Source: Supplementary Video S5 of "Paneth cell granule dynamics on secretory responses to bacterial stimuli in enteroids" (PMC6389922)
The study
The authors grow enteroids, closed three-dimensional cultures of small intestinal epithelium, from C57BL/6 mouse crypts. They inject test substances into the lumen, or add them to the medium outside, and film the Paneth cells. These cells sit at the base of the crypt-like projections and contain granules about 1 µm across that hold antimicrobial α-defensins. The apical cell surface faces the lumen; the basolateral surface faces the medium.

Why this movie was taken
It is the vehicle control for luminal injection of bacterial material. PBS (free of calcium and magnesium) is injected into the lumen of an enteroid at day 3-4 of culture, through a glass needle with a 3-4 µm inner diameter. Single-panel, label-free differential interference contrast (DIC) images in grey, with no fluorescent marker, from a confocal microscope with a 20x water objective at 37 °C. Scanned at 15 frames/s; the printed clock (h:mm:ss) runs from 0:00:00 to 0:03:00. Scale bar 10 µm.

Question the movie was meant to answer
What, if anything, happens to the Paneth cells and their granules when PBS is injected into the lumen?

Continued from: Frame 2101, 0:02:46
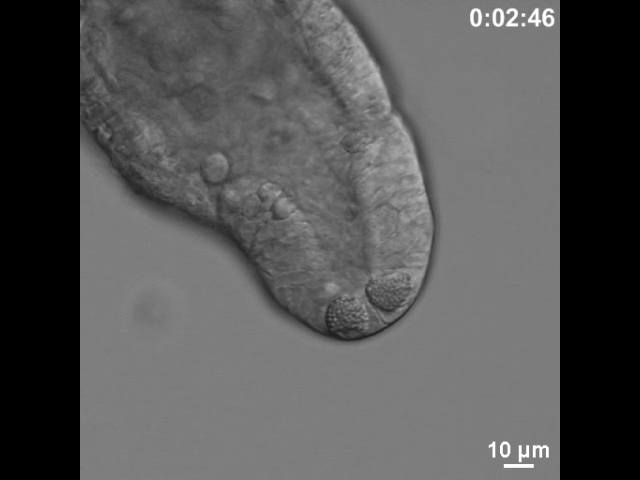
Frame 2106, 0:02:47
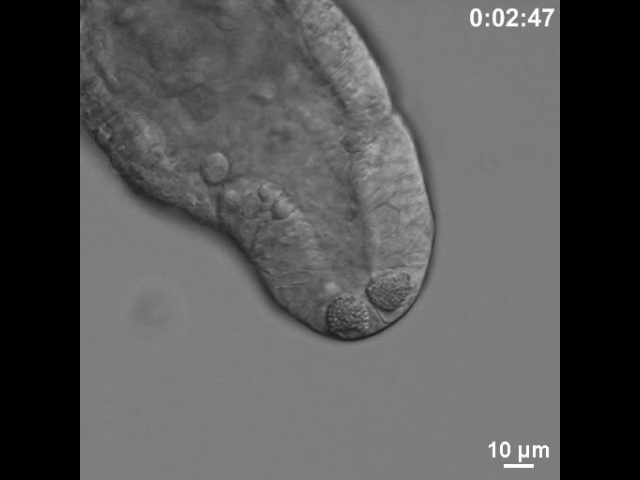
The Paneth cells remain loaded, and the system does not visibly respond over this second. Both granule masses stay densely packed in the same positions beside the thin granule-free cell, with no gap or plume at their apical ends. The tip cell's mass broadens by less than 1 µm and its neighbour's upper edge becomes slightly more irregular. The polygonal cell border in the side wall softens at the same time, so a small focus change explains these differences better than swelling or fusion of granules.

The third rounded outline on the side wall, which had just emerged, already looks fainter while the two bodies beside it stay in place. That supports refocusing over new shedding. The compact body by the tip cell's apex does not spread, the free shed cell stays still, and the bud keeps its width, so the epithelium is still holding its fluid. One second adds little to the case against delayed secretion, and single fusions could still be missed.

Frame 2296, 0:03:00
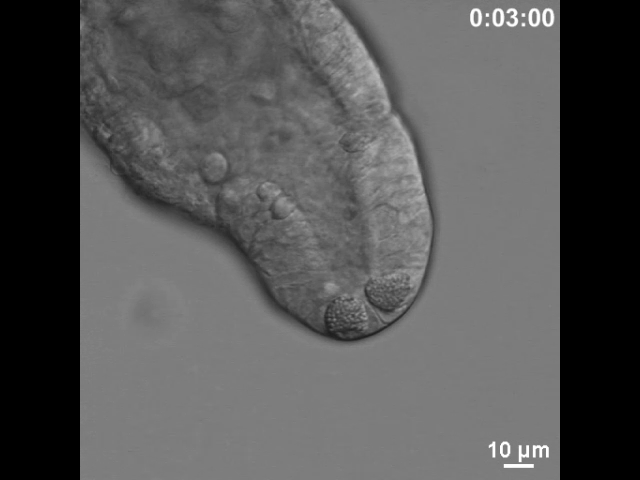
The Paneth cells end the recording still loaded, about two minutes after the needle probably left. Over these last 13 s both granule masses stay densely packed beside the thin granule-free cell, with no gap or plume at their apices. The tip cell's mass shortens very slightly and its neighbour's becomes a little more wedge-shaped. These changes are gradual and accompany altered sharpness of the wall cells' borders, so a slow focus change explains them better than lost granules.

The epithelium keeps its width and open lumen, so its junctions are probably still retaining the fluid. The shed cell stays still, and the two rounded bodies remain on the side wall as the third outline fades out of focus.

Puncture, distension and calcium- and magnesium-free PBS therefore caused deformation without visible degranulation. Single fusions and the out-of-plane third Paneth cell remain unresolved, and without a stimulus here, this movie cannot show that these cells were competent to secrete.

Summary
Stem and progenitor cells renew the crypt wall, while Paneth cells at its base store α-defensins in dense apical granules and, when stimulated, release them into the lumen. At 0:00 two Paneth cells are packed with granules, and a third probable one holds few. Around 0:07 the needle folds the epithelium; by 0:08 the sheet has recoiled, with the needle tip apparently in the lumen. At 0:31-0:32 another push drags the whole bud about 17 µm, and it springs back within a second. From about 0:43 to 0:53 the lumen opens, shed cells are displaced and the bud widens, most likely as PBS enters. At about 0:59 the wall is pulled and springs back, probably on needle withdrawal. The bud then stays distended to 3:00, so its junctions probably hold and the puncture seals or leaks slowly. The recording skips 1:05-1:20. A shed cell drifts through the lumen, slows progressively and almost stops by 2:26. Both main Paneth cells deform with the tip but remain densely granulated throughout.

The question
Luminal PBS distends the enteroid but causes no visible Paneth cell secretion. Comparing 0:00 with 0:53 shows the filling; 0:53, 1:33, 2:10 and 3:00 show both granule masses still packed, with no plume at their apices. Their small outline changes accompany tilt or refocusing. In the same study's carbachol movie, a Paneth cell's granule mass breaks up with obvious gaps within about two minutes; nothing like that happens here. For these two cells, the movie clearly answers whether such obvious degranulation occurs within about two minutes of filling. Overall the answer is partial: single fusions or a small partial release could be missed among the focus changes, the third Paneth cell leaves focus, 15 s are unseen, and entry of PBS is inferred from swelling. One enteroid, with no later stimulus, cannot establish that these cells were able to secrete.

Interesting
First, the lumen stays open and the needle-side wall looks thinner at 3:00 than at 0:00. The epithelium may seal the puncture and adapt to stretch. Persistent distension is fairly certain; sealing and thinning are less so, because focus differs. Luminal fluorescent dextran with membrane-labelled volume imaging would test both.

Second, each granule mass travels, deforms and recovers as one unit, most clearly at 0:31-0:32, when the granules keep their pattern while the bud is dragged, and again around 0:59. Tight packing or a cytoskeletal scaffold could hold it together. The cohesion is clear, its cause a guess. Repeating the stretch after actin or microtubule disruption, with granules labelled, would separate these.

Third, an oval body about 11 µm long sits at the apical border of the needle-side wall at 3:00, and a similar one is there at 0:00 and 1:33. It could be a goblet cell's mucin store or a dying cell awaiting extrusion. I am moderately sure it is the same structure, but unsure of its identity. Muc2 and cleaved caspase-3 staining afterwards would distinguish them.

